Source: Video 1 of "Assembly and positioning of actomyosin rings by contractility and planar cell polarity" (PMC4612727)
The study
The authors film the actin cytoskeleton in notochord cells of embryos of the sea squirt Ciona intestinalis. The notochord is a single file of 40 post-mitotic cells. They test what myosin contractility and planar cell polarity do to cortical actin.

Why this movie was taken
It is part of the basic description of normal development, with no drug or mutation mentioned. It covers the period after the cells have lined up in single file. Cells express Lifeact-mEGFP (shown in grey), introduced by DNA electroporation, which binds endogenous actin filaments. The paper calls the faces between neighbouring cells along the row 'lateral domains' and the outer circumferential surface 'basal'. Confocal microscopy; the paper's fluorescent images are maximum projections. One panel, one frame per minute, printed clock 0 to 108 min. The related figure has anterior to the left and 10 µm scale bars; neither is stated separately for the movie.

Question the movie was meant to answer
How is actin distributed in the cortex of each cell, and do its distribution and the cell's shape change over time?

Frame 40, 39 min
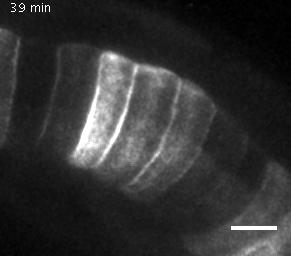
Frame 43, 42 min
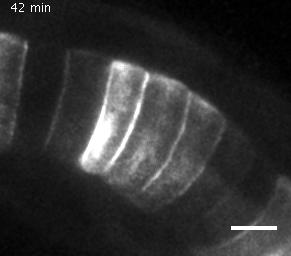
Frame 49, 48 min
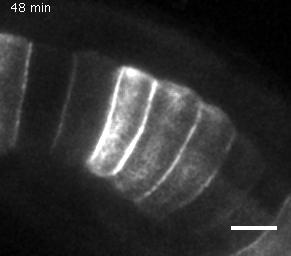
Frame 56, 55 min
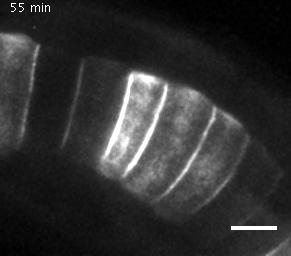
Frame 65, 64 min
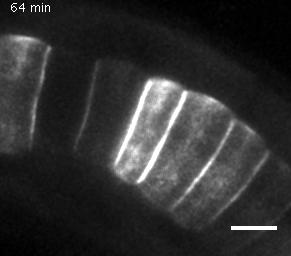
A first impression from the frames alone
Lateral domains all bow the same way while basal actin is one-sided, then flatten as it moves to mid-cell. Around 39-46 min the end cell's two lateral domains and the next one are all saucer-shaped in the same direction. The end cell's face beside its dense basal actin is indented and its opposite face bulges into the second cell. By 61-64 min these domains are much straighter, after the end cell's basal actin has left the outer boundary (about 48-51 min). Inference: a contractile basal band beside one face could squeeze cytoplasm toward the other and give each cell a polarised shape; centring the band would balance the two faces. Cell shape would then be a mechanical readout of actin polarity. Tilt is a serious alternative, because the domains look more curved again at 75 min after the embryo's position changed.

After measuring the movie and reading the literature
Bowed cell faces only loosely follow actin band
Faces between sea squirt notochord cells look bowed and five of six straighten for a few minutes, but in three of them the bow returns although the actin band is then most central, so viewing angle or tail movement is a likelier cause than the band, although neither was measured and the drug movies partly side with the band.

The claim that needs z data cannot be tested here: whether the faces are truly curved or only look so in projection. What follows is a ranking.

Ciona notochord cells form a row like a stack of coins. A basal actin band starts near each cell's anterior face and moves to mid-cell, the source paper's own result. The first reader proposed that the off-centre band squeezes the cell into a saucer, which flattens when the band is centred.

The shape change is seen. In frames 40-52, 6 of 6 measured faces bow to the right; by frames 62-65, 5 of 6 are flatter, A and B nearly straight. Synthetic arcs, an outer-edge trace and re-seeding support the measurement. The 'end cell' is not an end cell, and face L does not flatten.

The proposed cause does not explain this movie well. In 3 of 5 faces followed to the end (A, B, C) the bow returns when the bands are most central (centroids 0.45 and 0.50 in cells 1 and 2); D does not recover and L stays level. The bright cell's centroid barely changes between its bowed and flat states. The more offset cell 1 bows less than cell 2 in 75 of 78 frames. The expected link holds in 3 of 3 cells in frames 31-74, but reverses in 2 of 2 earlier and is lost or reversed in 3 of 3 later.

A cause shared along much of the row fits somewhat better: face M, two cells away, changes with A (r 0.42), and bow grows to the right in 67% of adjacent pairs. A tilt of 5-9 degrees would suffice in a maximum projection, but that is arithmetic, not measurement. Evidence against it: face L does not share A's changes, and only 1 of 8 face-jumps at the repositionings was unusual. I put tilt at 40% and true tail bending at 25%.

The other movies cut against my reading in part. All three are blebbistatin-treated. Early faces bow the opposite way (8 of 8), but as rings move anteriorly 4 of 7 faces shift in the direction the first reader predicts. In Video 3 one face straightens with an anterior ring and bows again when a new ring forms centrally, while its neighbours do not follow. Two faces show no link and one the opposite. With myosin inhibited this is no test of contractile squeezing, yet it keeps a band contribution possible (18%).

The paper shows the bowed faces in Fig 1E without comment and measures a basal-lateral angle (Fig 5B), not face bow. 'Artefact' is my single most likely label, not a proof.

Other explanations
1. Real 3D bending or loading of the tail, about 25%. For: shared changes in most faces. Against: in-plane angles between successive faces mostly rise while bow falls (A-B 4.8 to 6.4, B-C 4.4 to 6.8 degrees). Out-of-plane bend not testable.
2. One-sided basal band bows its cell's faces, about 20% as a real contribution, lower as the main cause here. For: within frames 31-74 bow falls as the centroid moves in, 3 of 3 cells (rho -0.64, -0.28, -0.44). Videos 2-4: 4 of 7 faces shift posteriorly as the ring moves anteriorly (Video 2 F1 -0.89, F2 -0.71; Video 3 F2 -0.76 with its posterior cell; Video 4 F2 -0.72). Video 3 F2 is the best case: -2.5% at the start, about straight (+0.7) with the ring anterior, -4.8% when a new ring is central, also on the edge away from the ring (-2.4, 0.2, -3.8), while F1 and F3 do not follow. Against: in Video 1 the sign reverses in frames 1-29 (2 of 2 cells, +0.68, +0.58) and is lost or positive in 76-109 (3 of 3, +0.23, +0.34, +0.02). Cell 1 is more offset than cell 2 yet bows less in 75 of 78 frames. In Videos 2-4, F1 and F3 of Video 3 show no link (-0.01 or weaker; 0.05) and F1 of Video 4 is opposite (+0.71). Blebbistatin inhibits myosin, so those movies cannot show a contractile squeeze; slow trends weaken the statistics.
3. Pressure or volume difference between neighbours, about 10%; no test available.
4. Tracing, saturation or blank-frame artefact as the whole story, about 5%; a check and re-seeding in a check speak against it.

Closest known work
PMC4612727 (source, opened in passages and figures): nearest. Same movie, same ring relocation, and a shape-based tension proxy (basal-lateral angle, Fig 5B), plus basal bulges with shifted rings; it does not measure bow of lateral faces or relate it to ring offset. PMC3913557 (opened in passages): equatorial ring drives elongation through lateral domains; no bowed faces or offset ring in passages read. PMC4892338 (review, opened in passages): nothing on face curvature in passages returned. PMC2966392 and PMC8688927 were seen in search lists only. Five searches gave no title or opening on this. Left as new: only an inconsistent, drug-treated, 4-of-7-face link between bow and ring offset.

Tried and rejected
My first version said Video 3 showed no posterior bow as the ring moved; a better three-estimate trace shows a shift in face F2, so that claim is withdrawn. It also leaned on the jump of face C at the first repositioning; counted over all faces this is 1 of 8. In-plane chord angle tracks bow within uninterrupted stretches but changes sign between them. Curvature per pixel gives the same course for A and B as sagitta/chord, so narrowing of cells is not the cause. Left, peak and right estimates disagree for Video 4 F1 and for Video 3 F3; these are unreliable, as is Video 2 F1 at its end, where the trace sits inside a thick band.

